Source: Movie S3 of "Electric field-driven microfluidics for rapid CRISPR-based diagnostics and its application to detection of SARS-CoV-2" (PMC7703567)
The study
The authors use isotachophoresis (ITP), an electric-field focusing method, in a glass microfluidic chip to purify nucleic acids from nasopharyngeal swabs and to run a Cas12 detection reaction. ITP is meant to gather charged molecules in a narrow moving zone, the ITP peak, between a leading and a trailing buffer.

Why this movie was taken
It is the detection step run on a SARS-CoV-2 negative control; a companion movie shows a positive control. No cells are filmed. Cas12-guide RNA and LAMP product are loaded in the leading buffer, and single-stranded DNA reporters (FAM fluorophore plus quencher) in the trailing buffer. The reporter fluoresces when cut. The target gene is not stated for this movie. Single panel, epifluorescence; the frames have a pale background, and the display colour scale is not explained. Detection runs used a constant 4 µA at room temperature. Printed clock (minute:second) 00:00 to 05:00; scale bar 0.5 mm.

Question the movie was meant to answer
Does fluorescence in the channel change over time in this control, and if so where and when?

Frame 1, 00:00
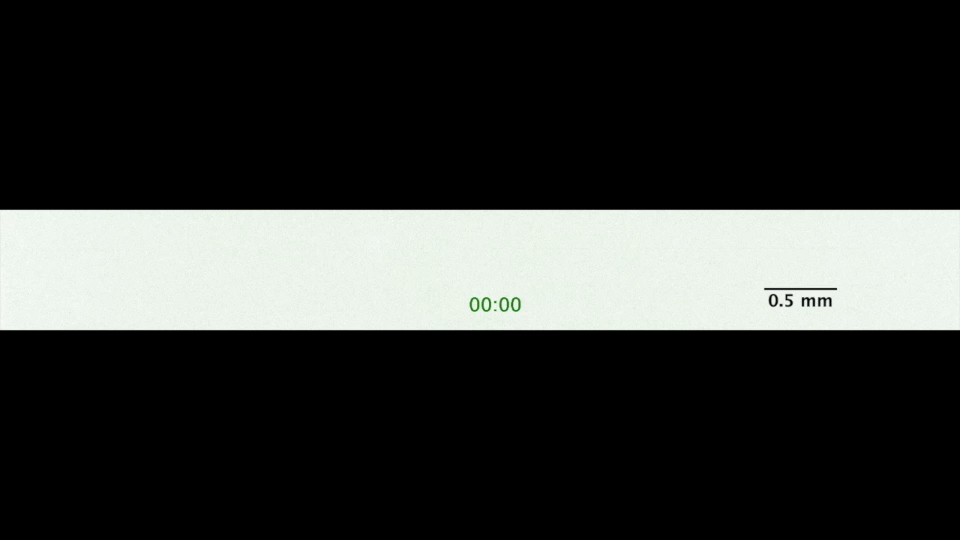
The system is a cell-free Cas12 reaction in a glass channel, poised to report whether viral sequence is present. Cas12 carries a guide RNA that matches a SARS-CoV-2 gene. In other work, pairing of that guide with target DNA opens the enzyme's nuclease site, which then also cuts nearby single-stranded DNA indiscriminately. Here that collateral cutting would separate FAM from its quencher, so each activated Cas12 could light up many reporters.

The electric field should bring the parts together. Reporters outrun the trailing-buffer ions from behind, while Cas12-guide RNA and LAMP DNA are overtaken by the faster leading ions, so all collect at the moving boundary, where high concentration speeds the reaction. The control asks whether this crowding alone produces signal when target should be absent. Cas12 should then stay inactive, although focused intact reporters could still glow faintly through incomplete quenching, and contaminating target or stray nuclease could cut some.

At 00:00 no focused fluorescent zone stands out from the nearly uniform background across the field of several millimetres. Accumulated cut reporter is therefore not detectable here, but the frame cannot show whether the ITP peak lies in view with dark reporters, is still outside it, or has not formed.

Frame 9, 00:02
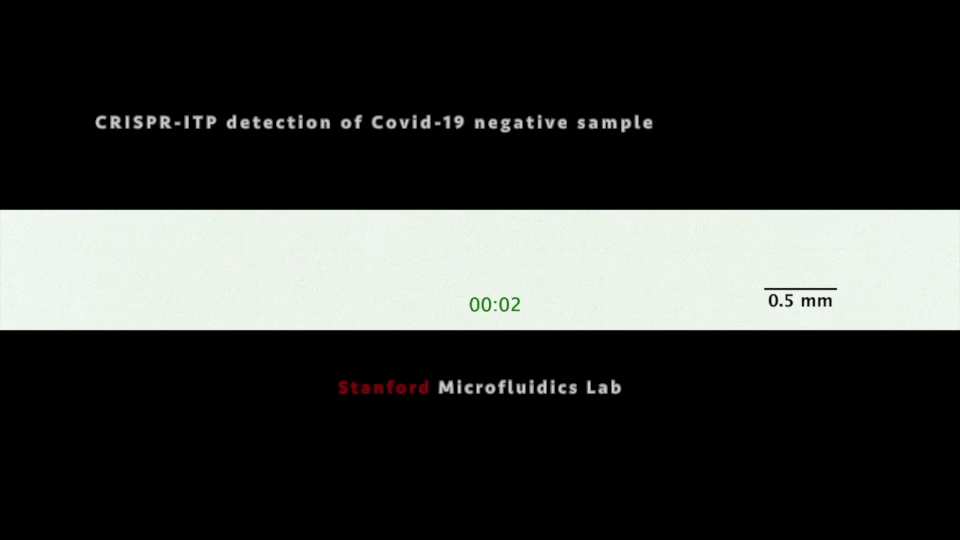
The reaction gives no detectable fluorescence over these two seconds: no band of freed FAM forms, moves or brightens anywhere in view, and the background varies no more than its own noise. Cas12 therefore has not cut enough reporter in this stretch of channel to be seen.

That is what inactive Cas12 would give, but it is weak evidence so soon. Even with target present, reporters must first be focused, guide RNA must pair with target, and many cuts must build up before the signal clears background, which probably takes much longer than two seconds. The blank channel also still fits an ITP peak that is outside the view or filled with well-quenched reporters. Only a lasting absence of signal would argue that focusing alone does not trigger cutting, and even that would need evidence that the peak had formed and was in view.

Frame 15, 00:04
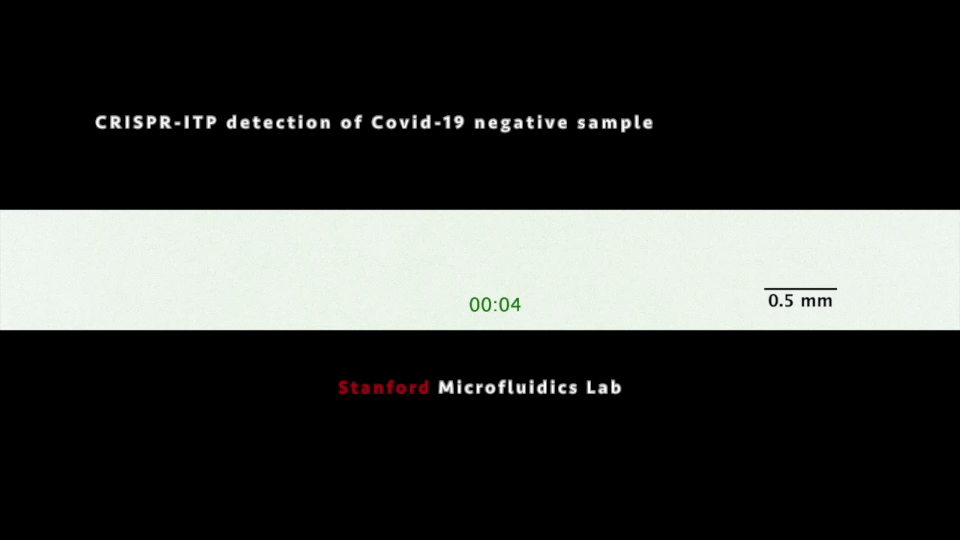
The reaction still shows no detectable reporter cleavage at 00:04: no band of freed FAM appears, travels or brightens along the channel, and the background stays even to within its noise. The system has not visibly changed.

The added two seconds make one explanation slightly less likely, a large pool of already cut reporter being swept through this stretch as a bright focused zone. They say little about Cas12 itself, because a slow leak of cutting, from trace target or stray nuclease, would probably need far longer to build a visible signal. Inactive Cas12 with intact, quenched reporters therefore remains the simplest reading, but a peak that has not yet reached this part of the channel would look the same.

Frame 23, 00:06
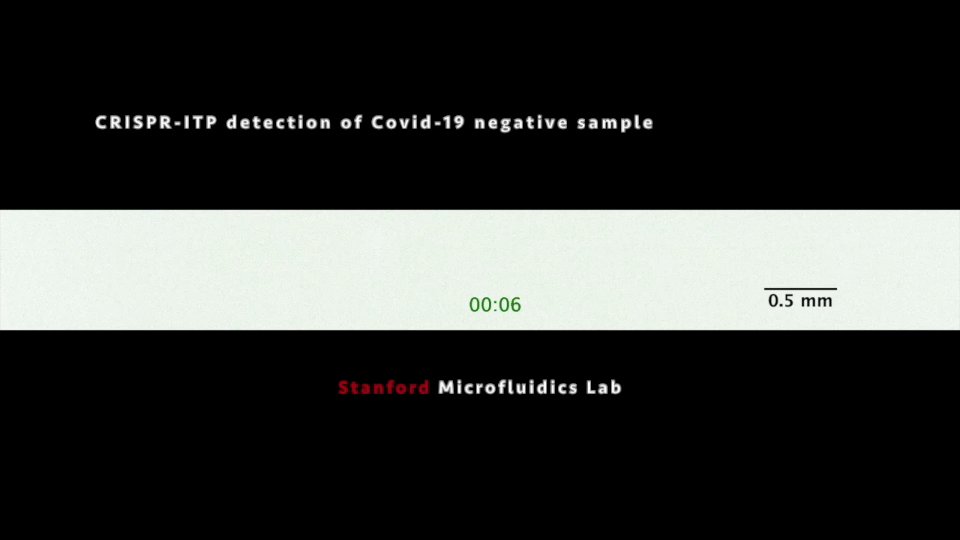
[clock 00:06] The Cas12 reaction remains silent through 00:06: no zone of freed FAM appears, drifts or builds up anywhere in the visible channel, and the background changes only by its frame-to-frame flicker. The system did not visibly change.

This extends the blank record without separating its explanations. Cas12 that finds no target, and so leaves the reporters intact and quenched, would look like this, but so would a reaction zone that has not arrived in view or cutting still too slight to detect. Six seconds is probably short compared with the minutes over which collateral cutting usually builds a readable signal in Cas12 assays, so the control's real test, whether prolonged crowding at the ITP peak produces any leak of signal, still lies ahead.

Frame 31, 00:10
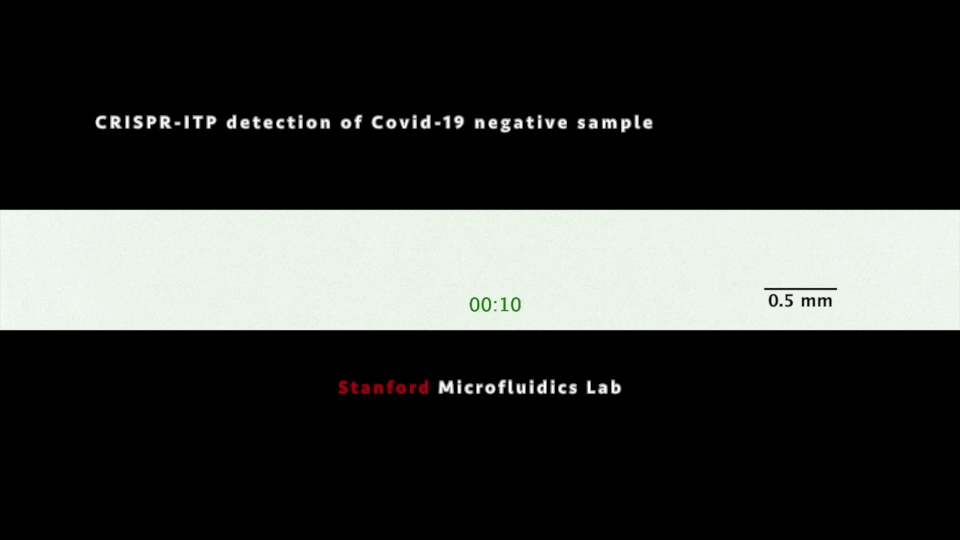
The Cas12 reaction shows no detectable reporter cutting between 00:06 and 00:10. No zone of freed FAM enters, moves through or builds up in the channel, and the background shifts only by the flicker seen between neighbouring moments. The system did not visibly change.

Over these four seconds there is also no diffuse rise along the channel, so reporter is not visibly being cut outside a focused zone either. That is limited evidence, because the reporters start in the trailing buffer and may not yet be in this stretch. Cas12 that lacks target and leaves its reporters quenched remains the simplest reading for a control, but a peak that is still out of view or dark would look the same. Ten seconds is probably still too short to expose slow leakage.

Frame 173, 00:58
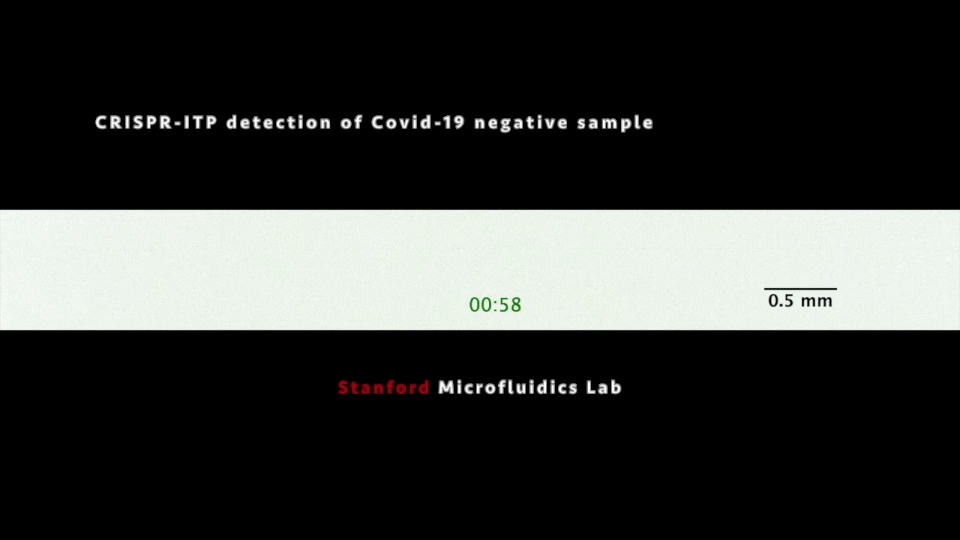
The ITP peak is probably crossing this stretch by 00:58, carrying almost no fluorescent FAM. A compact zone too faint to stand out at any one moment becomes detectable when its light is averaged along its path. It emerges at about 00:30, roughly a third of the way across the view, and moves one way at about 0.076 mm per second. By 00:58 it is about two thirds of the way across. It is slightly darker than the pale background, as fluorescence would be on an inverted display.

Steady motion along the channel axis is what constant current should give a focused zone, presumably travelling toward the leading buffer. The zone does not brighten steadily between 00:30 and 00:58, so no burst of reporter cutting is under way inside it.

Its faint light could come from focused, intact reporters whose quenching is incomplete, or from slight background cutting. Either fits Cas12 that has found no target. No lasting glow spreads along the channel, so strong unfocused cutting by stray nuclease is less likely, provided reporters have reached this stretch.

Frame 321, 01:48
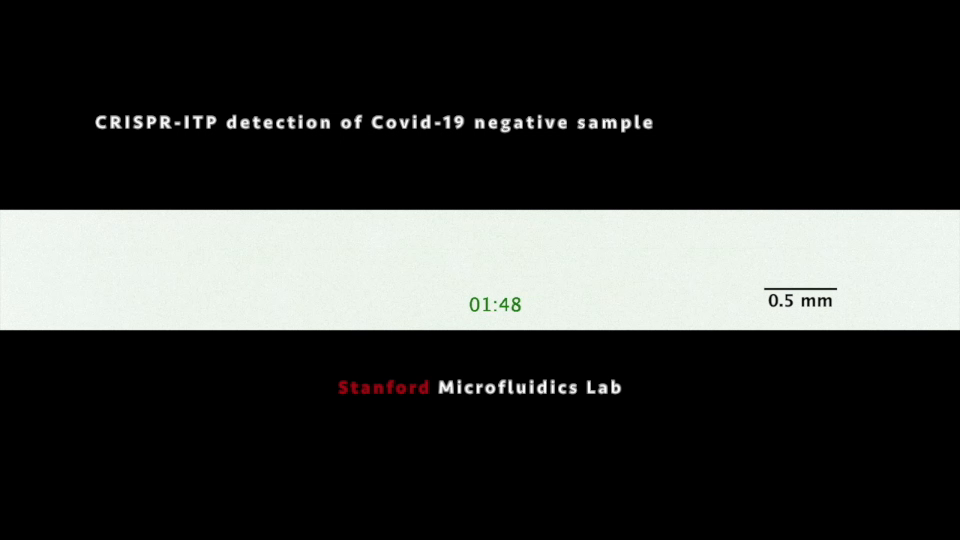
The faint, focused zone completes its crossing and leaves the view at about 01:23, still carrying little fluorescent FAM. From 00:58 it keeps the same speed, near 0.076 mm per second, and shows no steady brightening. From its exit to 01:48 the channel shows no detectable zone or trail.

A drifting zone that holds one speed from mid-view to the edge and leaves nothing behind behaves as the ITP peak should. FAM-bearing strands that are still charged stay at the moving boundary and travel with it. The blank channel after 01:23 therefore probably says nothing about Cas12, because enzyme and reporters have moved downstream together.

The weak signal during the crossing remains best explained by inactive Cas12 and imperfectly quenched reporters, though a slow leak from trace target could hide in light this faint.

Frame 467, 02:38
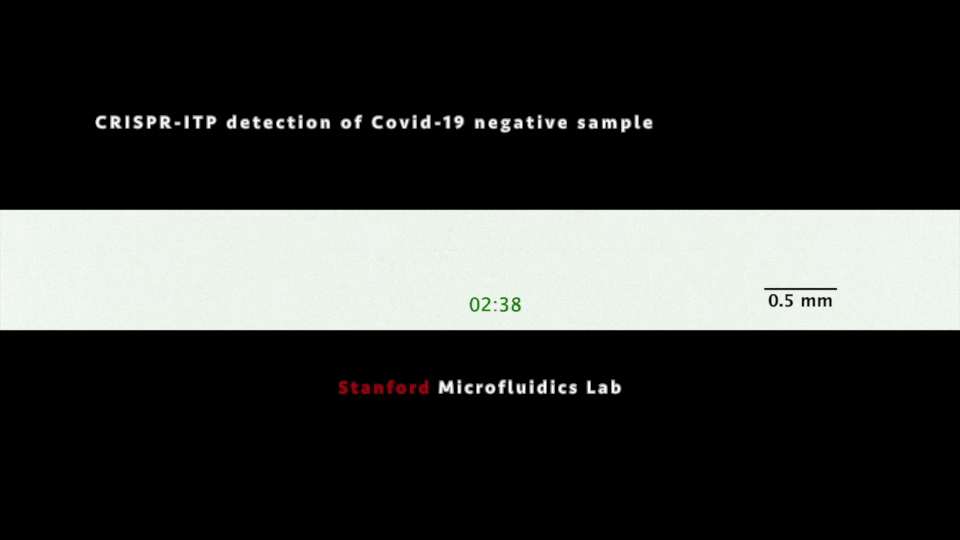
The ITP peak probably comes back into view, with somewhat more fluorescent FAM than before. The channel shows no zone from 01:48 until about 02:30, when a compact zone becomes detectable about a third of the way along the view. By 02:38 it is a small spot, roughly 0.1 mm across, travelling the same way as the earlier zone and at the same speed, about 0.077 mm per second.

The simplest reading is one peak that ran on downstream and was found again when the field was moved. The whole background dips and then steps up slightly between about 02:20 and 02:26, which fits an adjustment of the microscope. A second focused zone arriving from upstream is possible, as the movie does not record stage position.

At the same place in view, the spot is roughly twice as strong as in the first crossing, though both are faint. Reporters loaded in the trailing buffer should keep feeding the peak, so intact, imperfectly quenched reporters could account for this. Slow background cutting could too, as could the change in imaging conditions.

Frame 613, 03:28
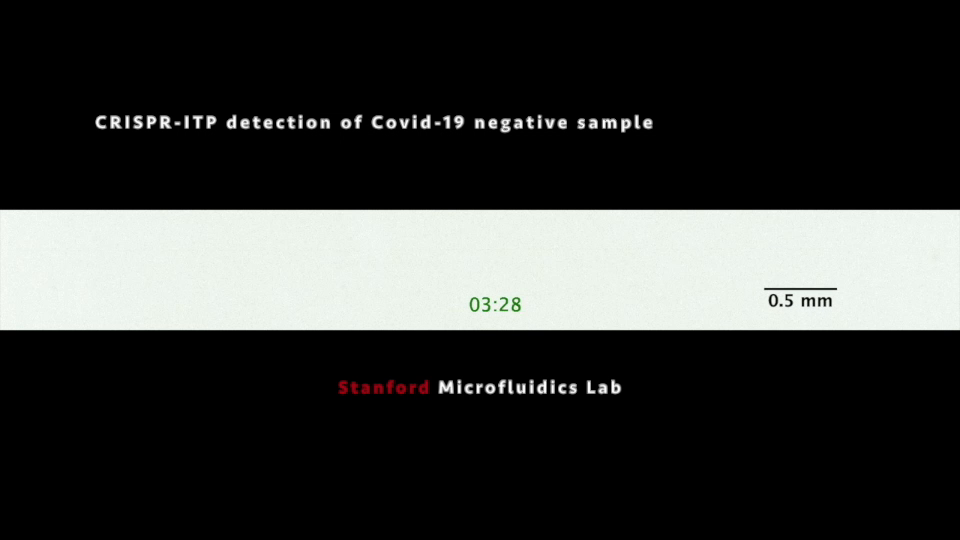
The ITP peak, the likely identity of the faint moving zone, crosses the rest of the view between 02:38 and 03:28 and is near the downstream edge by the end. It holds about 0.077 mm per second and shows no measurable brightening along the way. In the downstream part of the view it is about 2.7 times as strong as in the first crossing, yet still barely above background.

FAM signal in the peak has therefore risen a little over two minutes without a burst. Continued accumulation of intact, imperfectly quenched reporters would give this, and so would slow background cutting. A gradual gain would be expected to show within the crossing as well, so uneven light collection along the view, or changed imaging conditions between crossings, may shape the pattern.

The weak signal also fits Cas12's selectivity. LAMP can make spurious DNA without target; in a meningococcal assay, such products gave no signal when Cas12a was guided to the true sequence (PMC9066958). Nothing here shows whether LAMP by-products are present, so that selectivity is not tested.

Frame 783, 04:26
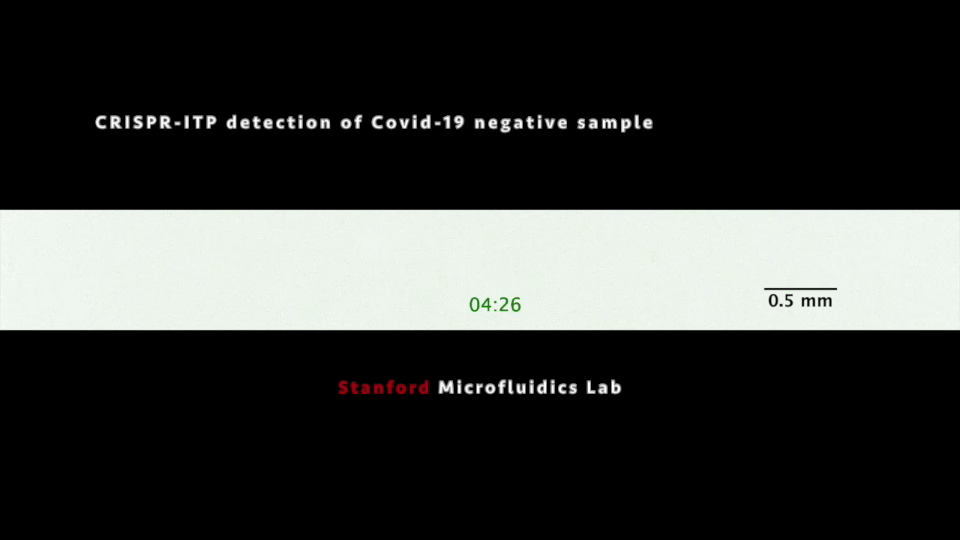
The ITP peak probably leaves the view at about 03:30 and is found again near the upstream end by about 03:38, now at its most visible but still weak. From there a compact spot, about 0.1 mm across, moves steadily along the channel at 0.076 mm per second and remains trackable through 04:26, when it is about two thirds of the way across.

The speed matches both earlier crossings. A stray particle would have no reason to repeat it, so a current-driven zone is the better reading. The quick reappearance just after the exit fits one peak being followed by moving the field, though the movie does not show the move itself.

In the middle of the view the spot is about 1.3 times as strong as in the second crossing, and after its first seconds in view it stops strengthening. Active Cas12 crowded with reporters would be expected to keep releasing FAM while reporters last. The small gain fits inactive Cas12 with accumulating, imperfectly quenched reporters; slow background cutting or altered light collection could contribute.

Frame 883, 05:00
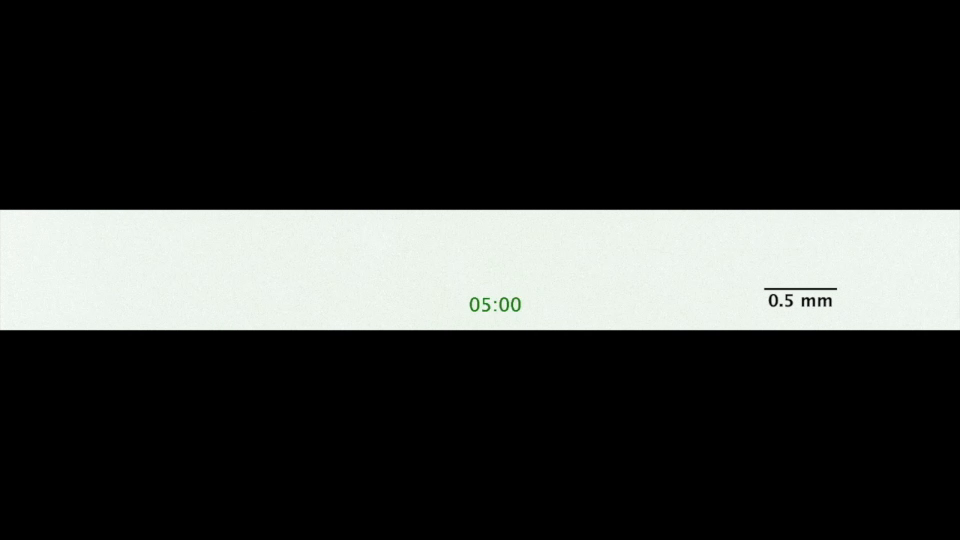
The ITP peak, still only faintly fluorescent, travels the remaining third of the view after 04:26 and leaves at about 04:53, so the run ends without a burst of reporter cutting. Its strength stays level to within measurement error during this last stretch, and no fluorescence marks the channel behind it. Between 04:53 and 05:00 no zone is in view.

The lack of a trail fits focused FAM staying with the peak, and argues against strong cutting outside it. The level signal argues against Cas12 turning on late in the run.

For this control, fluorescence does change, but only slightly and only inside the moving zone. It rises about 3.6-fold from the first crossing to the third at the same part of the view, from a level barely detectable. That fits Cas12 finding no matching DNA and leaving most reporters quenched even when crowded. The movie alone cannot show that the enzyme could work or what the small rise comes from; the positive control addresses the first.

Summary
This cell-free system is built to turn recognition of viral DNA into light. ITP is meant to crowd Cas12-guide RNA, LAMP DNA and quenched reporters into one moving zone. In other work, Cas12 whose guide pairs with matching DNA also cuts nearby single-stranded DNA, which here would part FAM from its quencher. Without a match, the enzyme should leave the reporters whole.

A faint, compact zone crosses the view three times, always the same way and at about 0.076 mm per second. It is detectable from about 00:30 to 01:23, 02:30 to 03:30, and 03:38 to 04:53. It is probably one ITP peak followed by moving the field downstream. Compared at the same part of the view, its signal is about 2.7 times stronger in the second crossing than the first, and about 3.6 times stronger in the third. It never becomes more than a weak spot, and it leaves no trail. Cas12 left inactive for lack of target is the simplest explanation.

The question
Fluorescence does change, slightly and only in the moving zone. The first crossing is too faint to see at single moments; the spot is weakly visible at 02:38 and 04:26. The rest of the channel shows no lasting rise, and the zone is out of view at 05:00.

In the companion positive control, a zone moves the same way at a similar speed, 0.076 mm per second in its second crossing. It grows into a strong spot whose measured signal is tens of times greater than here. This supports reading the faint spot as the ITP peak and shows what activated Cas12 does to it. The two displays may be scaled differently, so the ratio is only rough. In the authors' labelled-reagent movie, Cas12-guide RNA and reporters travel together in one zone, which makes their meeting here likely but does not record it.

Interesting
1. The peak's small rise could come from intact, imperfectly quenched reporters gathering from the trailing buffer, or from slow background cutting. Reporter accumulation seems more likely, with modest confidence. Repeating the run without Cas12 would separate them: accumulation should persist, while Cas12-dependent cutting should vanish.

2. The signal differs between crossings but is level through the downstream part of the second and third crossings. Uneven light collection along the view may mask a gradual rise, or imaging conditions may have changed between crossings; confidence is low. A second-colour inert dye focused in the same peak would mark it independently and correct for both.

3. Crowding reagents at the peak does not by itself produce a burst of cutting in this run. Confidence is moderate, because the display may not be linear and the control does not prove that this enzyme batch was active. Adding graded amounts of target DNA under the same settings, with raw intensities, would set the detection limit and the background rate.

